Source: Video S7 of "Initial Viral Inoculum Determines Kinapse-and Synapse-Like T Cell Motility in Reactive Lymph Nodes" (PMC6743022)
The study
The authors transfer fluorescent T cells into C57BL/6 mice, infect the mice one day later in the foot hock with a low or high dose of lymphocytic choriomeningitis virus (LCMV clone 13), and film the draining popliteal lymph node by intravital two-photon microscopy, to ask how virus dose relates to T cell behaviour.

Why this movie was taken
It is the 72 h time point after high-dose infection (7 x 10^5 pfu), in a series at 24, 48 and 72 h. Green: P14 CD8+ T cells, specific for an LCMV peptide. Blue: SMARTA CD4+ T cells, specific for another LCMV peptide. White: polyclonal control T cells. Orange: high endothelial venules (injected anti-PNAd antibody). The white object at top left is likely an autofluorescent macrophage. Arrowheads mark example P14 (filled) and SMARTA (empty) cells. Antigen-presenting cells are not labelled. Single panel, rendered from z-stacks of 11-16 planes 4 µm apart, taken every 20 s; printed clock in min:s, 00:00 to 20:00. Some frames are repeats. Scale bar 20 µm.

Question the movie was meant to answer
How do virus-specific and control T cells move, and how are they arranged, in the draining lymph node at this time?

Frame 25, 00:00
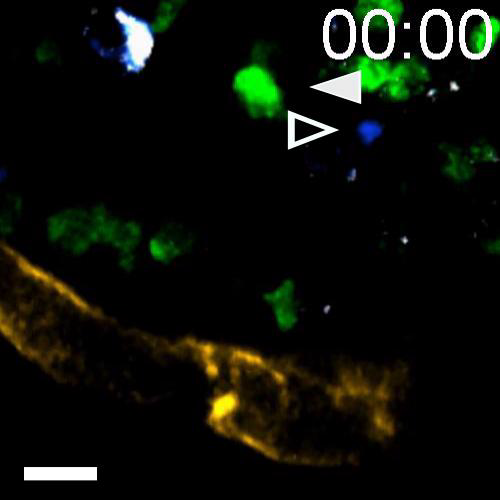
This is the T cell zone of a draining lymph node, where T cells leave blood by crossing the tall endothelium of high endothelial venules, then crawl over a stromal network scanning dendritic cells for antigen. In other studies, naive T cells move at roughly 10 µm/min (PMC4865483), slow or arrest when they recognise antigen, and after a day or two regain motility, enlarge and divide. Here P14 and SMARTA cells can see LCMV peptides and polyclonal cells mostly cannot, so comparing their paths separates antigen-driven behaviour from the node's general condition after a high virus dose.

At 72 h the P14 population looks activated. The marked cell is about 15 by 10 µm, against roughly 6–7 µm for the marked SMARTA cell, which fits a CD8+ blast, although an optical section off-centre could make the SMARTA cell look small. P14 cells dominate the field, several in a tight group near that SMARTA cell and others within tens of micrometres of the PNAd-positive venule. Their unequal brightness could reflect label dilution by division, or depth. Whole control cells are missing: the white specks are mostly only 2–3 µm and many carry SMARTA-channel signal too. Similar specks occur in this study's uninfected node beside whole, moving control cells, so they are more likely tissue autofluorescence than pieces of dying T cells. Whether the P14 group is held by unlabelled antigen-presenting cells, or is moving, one frame cannot tell.

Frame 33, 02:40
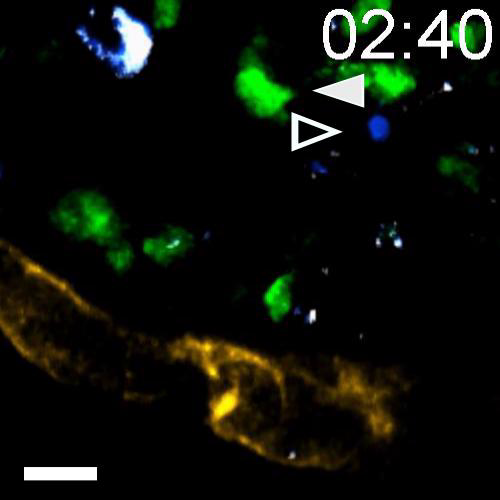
The P14 cells are mostly staying put while remaining active at their surfaces, which answers the open question about movement for now. The marked P14 cell shifts only about 1 µm in 160 s but bulges on the side toward the SMARTA cell. The P14 cell nearest the venule moves about 2 µm, and its irregular outline rounds up. At the naive pace a cell would have covered some 25 µm of path. The venule wall holds its place, so these small displacements are not hidden by tissue drift.

Continued reshaping suggests live cells with working actin that are tethered, probably by unlabelled antigen-presenting cells, rather than dead ones. The SMARTA cell also gets nowhere, but by rocking: it moves out to nearly 5 µm from its start and ends about 3 µm away. It stays about 7–8 µm across throughout, so an off-centre section now looks less likely to explain its small size.

No whole control cell is evident, only flickering specks, so inflammation or tissue damage slowing all T cells cannot be excluded.

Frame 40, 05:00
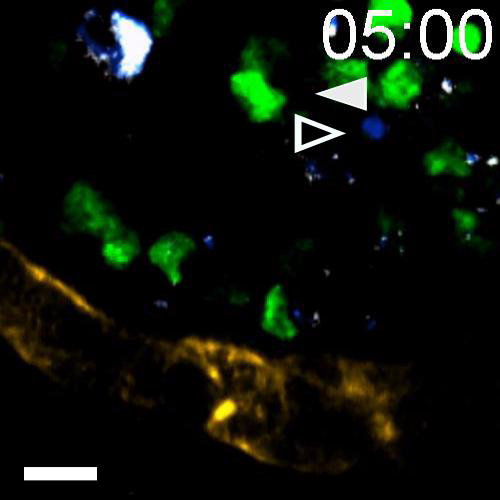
The P14 cells are still confined as a group, but they are not all locked in place: some probe back and forth without going far. The P14 cell nearest the venule stretches about 3–4 µm away from it by 04:00, then shifts about 7–8 µm back toward it within the next minute. That approaches naive pace, so its motor machinery works, and its net gain of about 4 µm understates its activity. Another P14 cell near the venule first stretches out at 03:00 to touch a P14 neighbour, lets go by the next time point, and by 05:00 points a narrow process toward the venule instead. By contrast, the marked P14 cell shifts only about 1 µm, consistent with a stable contact with an unlabelled antigen-presenting cell, though crowding could also restrain it. The far-right P14 cell, present from the start, brightens and reshapes within a few micrometres, and a smaller P14 profile that appears near it from 04:20 probably moved in from another depth.

The SMARTA cell keeps rocking over a few micrometres. It shrinks to a dim sliver at 04:00 and recovers within 20–40 s, through deformation or movement in depth, so its size is a weaker clue to activation than I suggested. Control cells still offer no comparison.

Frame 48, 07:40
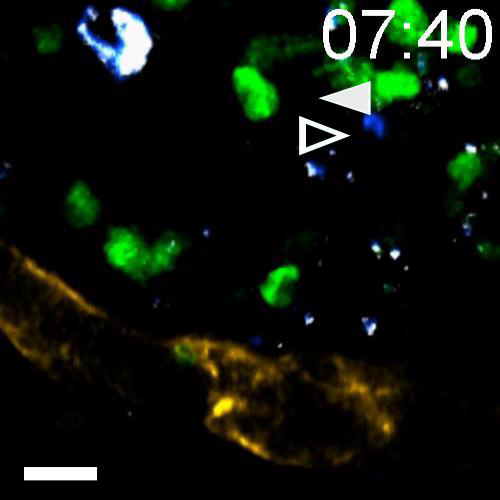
The P14 cells remain locally confined, but they keep exchanging contacts. The P14 cell beside the venule elongates to about 18 µm and reaches the PNAd-positive wall by 06:00, then lets go. By 07:40 it has contracted and backed off about 12 µm, roughly at naive pace. It is therefore patrolling a small territory rather than crossing the wall. Its neighbour withdraws the process it had aimed at the venule and meets another P14 cell by 06:00. The two stay together while a dimmer P14 cell separates from their far side, perhaps gathering on a shared, unlabelled antigen-presenting cell or adhering directly.

A faint P14 cell appears at the venule wall from 05:20, stretches inward at 06:40, then rounds up there. It may be adhering inside or crossing, but overlap in depth is possible and its direction is unresolved.

The marked P14 cell stays within about 2 µm while changing shape, supporting tethering or crowding over immobility through death. The SMARTA cell is held less tightly: it swings out to 6–7 µm from its start at 05:40 and again at 07:00, returning to within about 3 µm each time. It is motile but confined.

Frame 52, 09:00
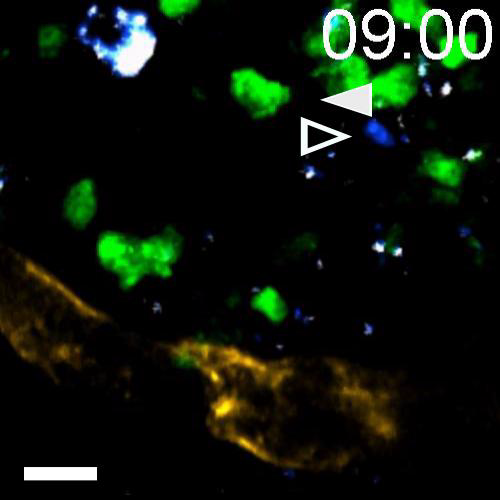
The P14 cells go on moving in short steps within small territories. The far-right one, which has kept to the same neighbourhood since the start, shows how it moves: by 08:20 it is two lobes joined by a narrow waist. By 08:40 the rear has drawn up into a single compact cell, so this was not division. Its centre shifts about 6 µm between 08:00 and 08:40, close to naive pace, which suggests actomyosin contraction pulling it through a gap in the stroma. It moves away from a stationary bright speck it had been touching, perhaps an autofluorescent inclusion in an unlabelled phagocyte.

The P14 cell that had left the venule comes back about 5–6 µm toward it, supporting patrolling. The marked cell instead swings its long axis toward the P14 group while its centre barely moves, as a tethered cell probing might. The joined pair holds together as it reshapes, favouring a lasting contact, though its partner is unseen.

The faint P14 cell remains at the venule wall, its crossing unresolved. The SMARTA cell sits against the overlaid arrowhead, which covers part of it at 08:00–08:20, so its apparent thinning says little about the cell. Control cells still give no comparison.

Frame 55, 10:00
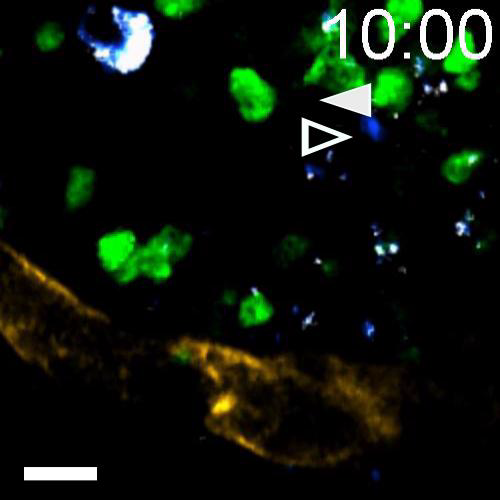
The P14 cells are still testing their surroundings without leaving them. The marked cell shows a whole probing cycle: by 09:20 it sends a pointed process toward the P14 group, and by 10:00 it has pulled the tip back about 5 µm and turned its long axis across that direction, while its body shifts only about 2 µm. This fits actin-driven probing by a cell anchored elsewhere, probably to an unseen antigen-presenting cell.

Other P14 cells creep at about 4–5 µm/min, half naive pace or less. A dim one beside the joined pair moves steadily away from the venule, whereas the far-right cell draws in its trailing edge and returns to the stationary bright speck it had left, perhaps debris or part of an unlabelled phagocyte. The pair rounds up and shows clearer borders, with additional P14 bodies against it, yet stays in contact, so it is better called a small cluster.

The SMARTA cell dims at 09:20 and is bright again by 10:00 beside a P14 neighbour. The overlaid arrowhead covers part of the gap, so neither its exact shift nor a contact can be read.

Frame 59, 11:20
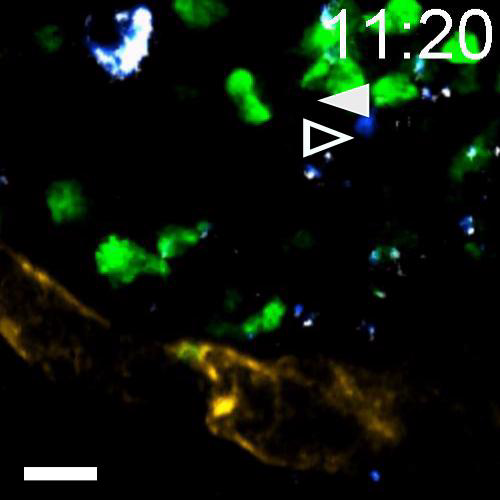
The P14 cells are still reshaping more than travelling. The marked cell goes from a smooth oval to a dumbbell by 11:20, its narrow waist deepening from 10:40 while its centre barely shifts. That could be a contraction as it squeezes or pulls against an attachment, or the start of cytokinesis, since activated CD8+ cells divide at this stage. Two separating bodies would be needed to call it division.

The cluster is loosening: one P14 cell stretches away and contracts again, leaving only a thin bridge to the others, so this looks more like a temporary contact than firm adhesion. A dim P14 cell nearby moves about 5 µm toward the venule and rounds up, again well below naive pace.

The P14 cell beside the venule elongates along the wall. The faint one shifts 2–3 µm, and its signal now overlaps PNAd, which fits a cell lodged in the endothelium, though not proof of crossing. The SMARTA cell rocks over 2–3 µm against the overlaid arrowhead, which hides its edge.

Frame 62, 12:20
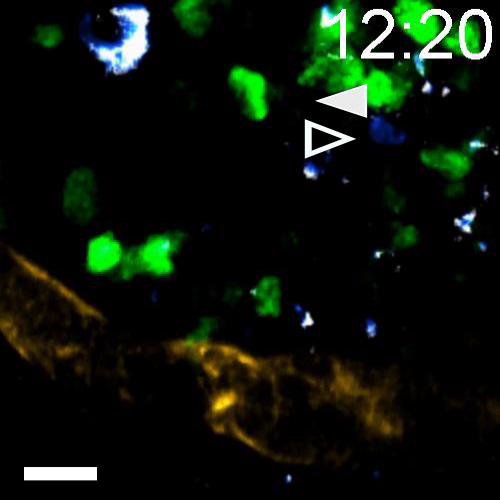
The P14 cells keep remodelling in place, and the marked one now argues against division: its waist persists at 11:40, but by 12:20 it has filled in and left one thick, bent cell, with the centre moved only about 1.5 µm. Squeezing or tension on an attachment now explains the dumbbell better than cytokinesis.

The faint P14 cell leaves its overlap with PNAd. Most of its body now lies on the tissue side, about 6 µm along, tapering back to the wall. This fits emergence from the venule into the parenchyma, though a cell peeling off the outer wall would look similar. Its brighter neighbour retracts its process within 20 s, rounds up, then backs away about 4 µm.

The SMARTA cell stretches to about 11 µm and reappears about 6 µm away. The 12:00 image repeats 11:40, so this step took 40 s, near naive pace, and its starting position was partly covered by the overlaid arrowhead. It resembles the swings of about 5 µm seen before 08:00: a motile cell confined to a small area, and no sign of departure. The same repeat makes many cells seem to change at once here.

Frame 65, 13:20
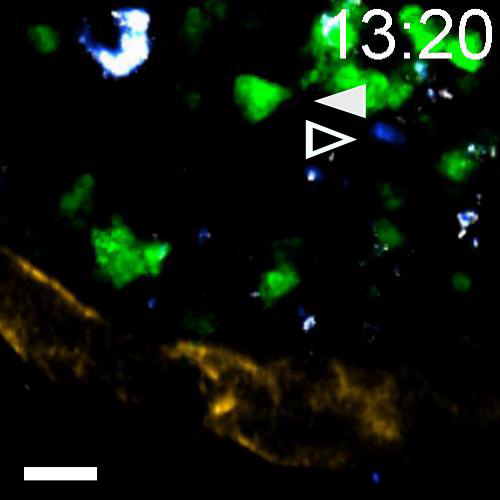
The P14 cells are still probing from fixed positions. The marked cell opens its bent body into a triangle, then pushes a point about 3–4 µm toward the P14 group while its centre advances only about 2 µm. It probed the same way at 09:20, so it repeatedly reaches toward that group, perhaps drawn by local chemokine or an unseen antigen-presenting cell.

Near the venule, the compact P14 cell in the cluster spreads and becomes granular within 20–40 s, closing the gap to its partners, so the loosening seen earlier was temporary. Spreading onto a shared surface would do this, but overlap in depth or early damage is possible. Another P14 cell near the wall backs away about 5 µm.

The faint P14 cell dims abruptly, leaving traces at the wall and a weak body just inside the tissue; this leaves its emergence unproven. The SMARTA cell brightens without net displacement, so its earlier step did not begin sustained migration.

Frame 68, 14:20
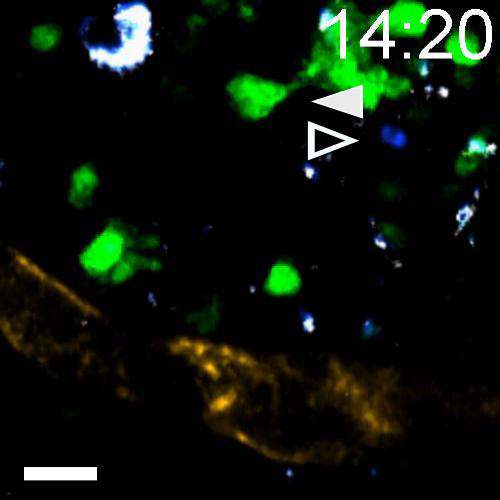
The marked P14 cell turns probing into contact. Its point, about 4–5 µm short of the P14 group at 13:20, is linked to it by a thin bridge at 14:00 and still joined at 14:20, while its body barely moves. Because its own point advances only about 1 µm, part of the bridge probably comes from the group; actin-driven extension by cells on both sides, or toward a shared antigen-presenting cell, would explain this. Direct signalling is not shown.

In the cluster near the venule, the granular spread gives way within 20 s to a bright, compact body that then moves about 2 µm toward the wall, with dimmer finger-like lobes on its far side. If this is the same cell, it has contracted and is dragging attachments, which argues against early damage; a second cell rising from depth would look similar. Another P14 cell pulls in its dim tail and rounds up without travelling.

The faint P14 cell persists just outside the wall, its origin unresolved. The SMARTA cell dims, then returns two-lobed about 3–4 µm away, which alone is not division.

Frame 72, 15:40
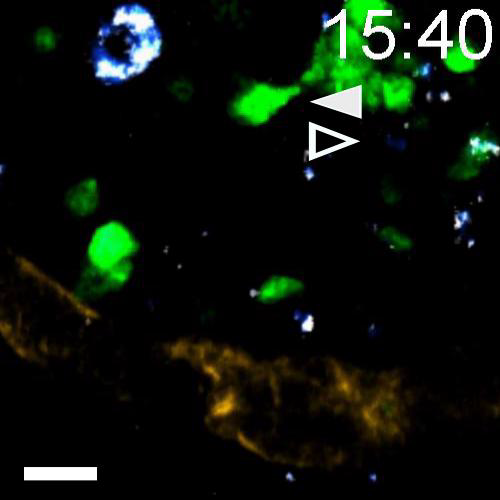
The marked P14 cell holds its contact with the P14 group from 14:00 through 15:40. Its thin bridge thickens into a broad taper while its body moves only about 2 µm, as expected if actin or cytoplasm feeds into a stabilised protrusion. Whether it is gripping a P14 cell or a shared, unlabelled antigen-presenting cell remains unseen.

Near the venule, the cluster reverses its layout. The finger-like lobes collapse by 15:20, then the bright body sits about 2–3 µm farther from the wall with a dimmer lobe reaching back to it. One cell repolarising would do this, as would a partner sliding beneath. The nearby dim P14 cell stretches toward the cluster at 15:00, then retracts.

The faint P14 cell fades away, so its emergence stays unproven. The SMARTA cell dims in place without producing two bodies, giving no support for division. The probable macrophage's crescent closes around a dark core, perhaps a nucleus or vacuole, though changing depth could explain these last three changes.

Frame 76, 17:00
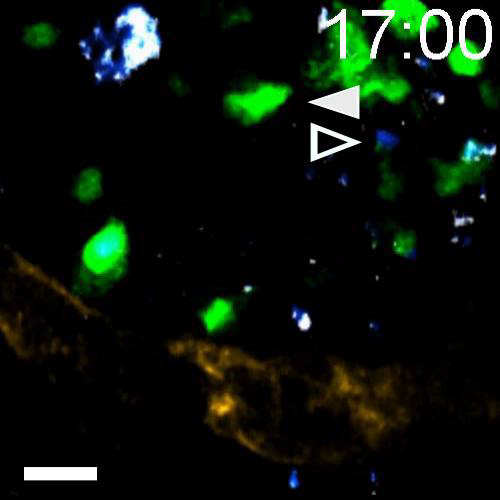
A P14 cell near the venule breaks the confined pattern and shows what these cells' motility machinery can do. It moves only about 3 µm until 16:20, when it pushes a thin process toward the venule. By 16:40 it is a dumbbell with its front lobe filling, and by 17:00 it is a compact cell with a faint trailing strand. The last 40 s carry it about 15 µm, well above naive pace, as expected if actomyosin contraction drives the body through a narrow gap. It stops short of the PNAd-positive wall, so it has not entered the vessel.

The marked P14 cell has let go of the P14 group: a gap opens by 16:20 and remains as its taper shortens. The thickened bridge I read as a stabilised protrusion was therefore a contact of a little over two minutes.

The SMARTA cell brightens and shifts about 3 µm as a dim P14 process reaches beneath it from 16:40. They may touch, but depth overlap is possible.

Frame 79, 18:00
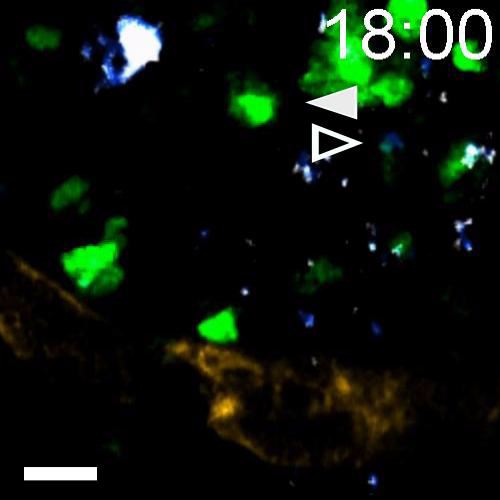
The P14 cell that sprinted toward the venule brakes at the wall. It covers only about 3 µm in this minute, after 15 µm in 40 s, and by 17:40 has become triangular with its broad side facing PNAd. It may be spreading on the outer vessel surface or perivascular stroma, so the burst looks like repositioning and does not begin sustained migration.

The dim P14 cell that reached toward the SMARTA cell now follows its own process. At 17:20 it is a strand about 18 µm long whose tip overlaps the SMARTA signal, and by 18:00 its rear has drawn up, as expected if contraction hauls the body after an anchored front. The overlap is broad at 17:40; by 18:00 the SMARTA cell is shrinking and dim. Touch is likely, but the cells may lie at different depths, and nothing here reports signalling.

In the cluster, the bright P14 body pulls away about 4 µm while its former tip stays behind as a dim knob, as if its rear were still anchored. By 18:00 a dimmer rounded body stands out beside it, favouring a separate partner over one repolarising cell. The nearby dim P14 cell moves about 6 µm. The marked P14 cell retracts its point by about 4–5 µm and rounds up.

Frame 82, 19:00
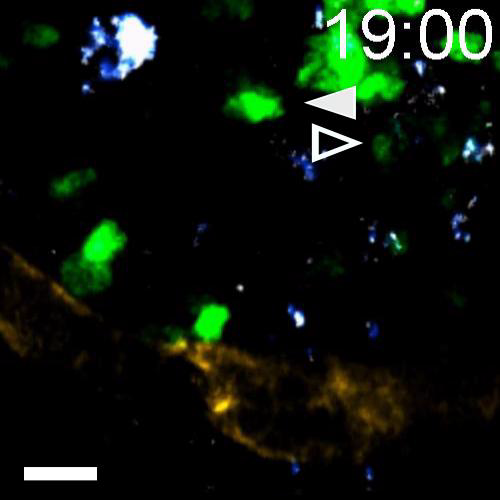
A dim P14 cell has moved into the place the SMARTA cell occupied. Its body, some 12 µm away at 16:20, has followed its process at roughly 4 µm/min, and by 19:00 it is a rounded cell about 8 µm long where the SMARTA cell sat. The SMARTA signal is largely lost from 18:20. The SMARTA cell may have been pushed aside or crawled out of the imaged depth; its death is not shown.

The cluster beside the venule separates into two P14 cells sliding past each other. By 18:40 the bright cell stretches into the dim knob, and by 19:00 it has contracted there, about 3–4 µm farther from the wall. The knob was therefore probably its own protrusion, and actomyosin contraction pulled the body after it. The dim partner, now a rounded body about 13 µm across, shifts about 4–5 µm the other way. Their unequal brightness makes freshly divided daughters unlikely.

The P14 cell at the vessel moves only about 1–2 µm as its flat base rounds. Dim P14 signal reappears over the nearby PNAd; crossing remains unproven. The marked P14 cell edges about 1–2 µm back toward the P14 group. The far-right P14 cell also fades, so movement out of the imaged depth is more likely than death.

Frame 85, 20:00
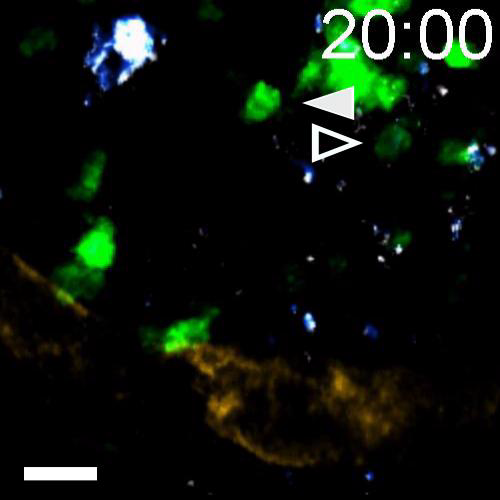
Two P14 cells engage the venule surface as the movie ends. The one at the vessel elongates along the wall, keeping a pointed trailing end, and its centre advances about 8 µm in the minute, close to naive pace. Its front merges with the dim P14 signal, which may inflate that advance, and overlaps PNAd. In other work on this node, T cells crawl at about 5 µm/min in a channel between endothelium and perivascular stroma (PMC9715433); this cell could be there, but crossing remains unproven. The cluster's dim partner also reaches the wall by 19:40 and overlaps PNAd there, while its bright neighbour stays almost in place.

The P14 cell that moved into the SMARTA cell's place spreads to about 11 µm and stays; the SMARTA cell does not return. The marked P14 cell draws in its rear while its front holds short of the P14 group, advancing its centre only about 2 µm. The far-right P14 cell reappears, supporting a depth excursion over death.

Over 20 minutes, P14 cells mostly probed and patrolled small territories, with occasional bursts. With no trackable control cell, this movie cannot separate antigen-driven retention from a general slowing in the infected node.

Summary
In an infected node, T cells crawl over stroma, scan antigen-presenting cells and hold still where they recognise antigen. At 72 h after high-dose LCMV, P14 cells are large and mostly confined, yet keep remodelling their surfaces. The marked P14 cell ends only about 4 µm from its start, despite probing at 09:20 and 13:20 and touching the P14 group from 14:00 to 16:00. This suggests living, motile cells held by unseen antigen-presenting cells or by crowding; the authors call the marked cells' behaviour synapse-like, but nothing here reports signalling. Near the venule, P14 cells join and separate, ending as two cells sliding past each other (19:00). One P14 cell patrols until 16:20, then covers about 15 µm in 40 s, brakes, and by 20:00 lies along the PNAd-positive wall, where a second P14 cell also arrives. Contraction after leading extension probably drives these steps. The SMARTA cell rocks within several micrometres of its start. From 16:40 a dim P14 cell extends to it, draws its body up and occupies its place by 19:00, as the SMARTA signal disappears (18:20). No vessel crossing, division or death is established.

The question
The movie answers this partly. It is clearest for P14 cells: they dominate the field, gather in groups near the SMARTA cell and beside the venule, and mostly stay local (00:00, 09:00, 12:20), with a burst at 16:20–17:00 and wall contact at 20:00. For SMARTA cells it offers essentially one example, confined but not arrested: it makes repeated steps of about 5–6 µm yet is displaced only about 6 µm from 00:00 to 17:00. An overlaid arrowhead hides part of it between about 07:40 and 12:00, so their population behaviour remains open. For control cells it gives no motility answer, because only small specks appear. Slow P14 movement therefore cannot be assigned to antigen rather than to the infected node, and this movie alone cannot show an effect of dose or time.

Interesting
1. Two P14 cells reach the outer venule wall by 20:00. Perivascular stroma or antigen-presenting cells may attract them, or they may be leaving or passing by chance. In other work, T cells crawl between venule endothelium and its stromal sheath, and favour crossing that sheath where dendritic cells cover it (PMC9715433). Wall contact is fairly certain, purpose is not. Tracking many cells in 3D with a lumen dye and labelled dendritic cells, with and without CXCR3 blockade, would test this.

2. Whole control cells are missing here, although the study's uninfected and low-dose 72 h movies contain them. The small specks in the SMARTA and control channels do not explain the loss, because similar specks occur in the uninfected node; they are probably autofluorescent. Bystander T cells may be lost, excluded or diluted as the node swells, or simply absent from this field. Confidence is low from one field. Flow cytometry counts, death markers and unlabelled recipients would distinguish these.

3. The marked P14 cell repeatedly reaches toward the same P14 group, and another P14 cell moves into the SMARTA cell's position. They may sense local chemokine, other T cells or a shared antigen-presenting cell. The repetition is clear, though it comes from one cell, and the takeover could be passage at another depth. Imaging calcium and labelled dendritic cells, with peptide–MHC or LFA-1 blockade, would separate antigen signalling from adhesion.

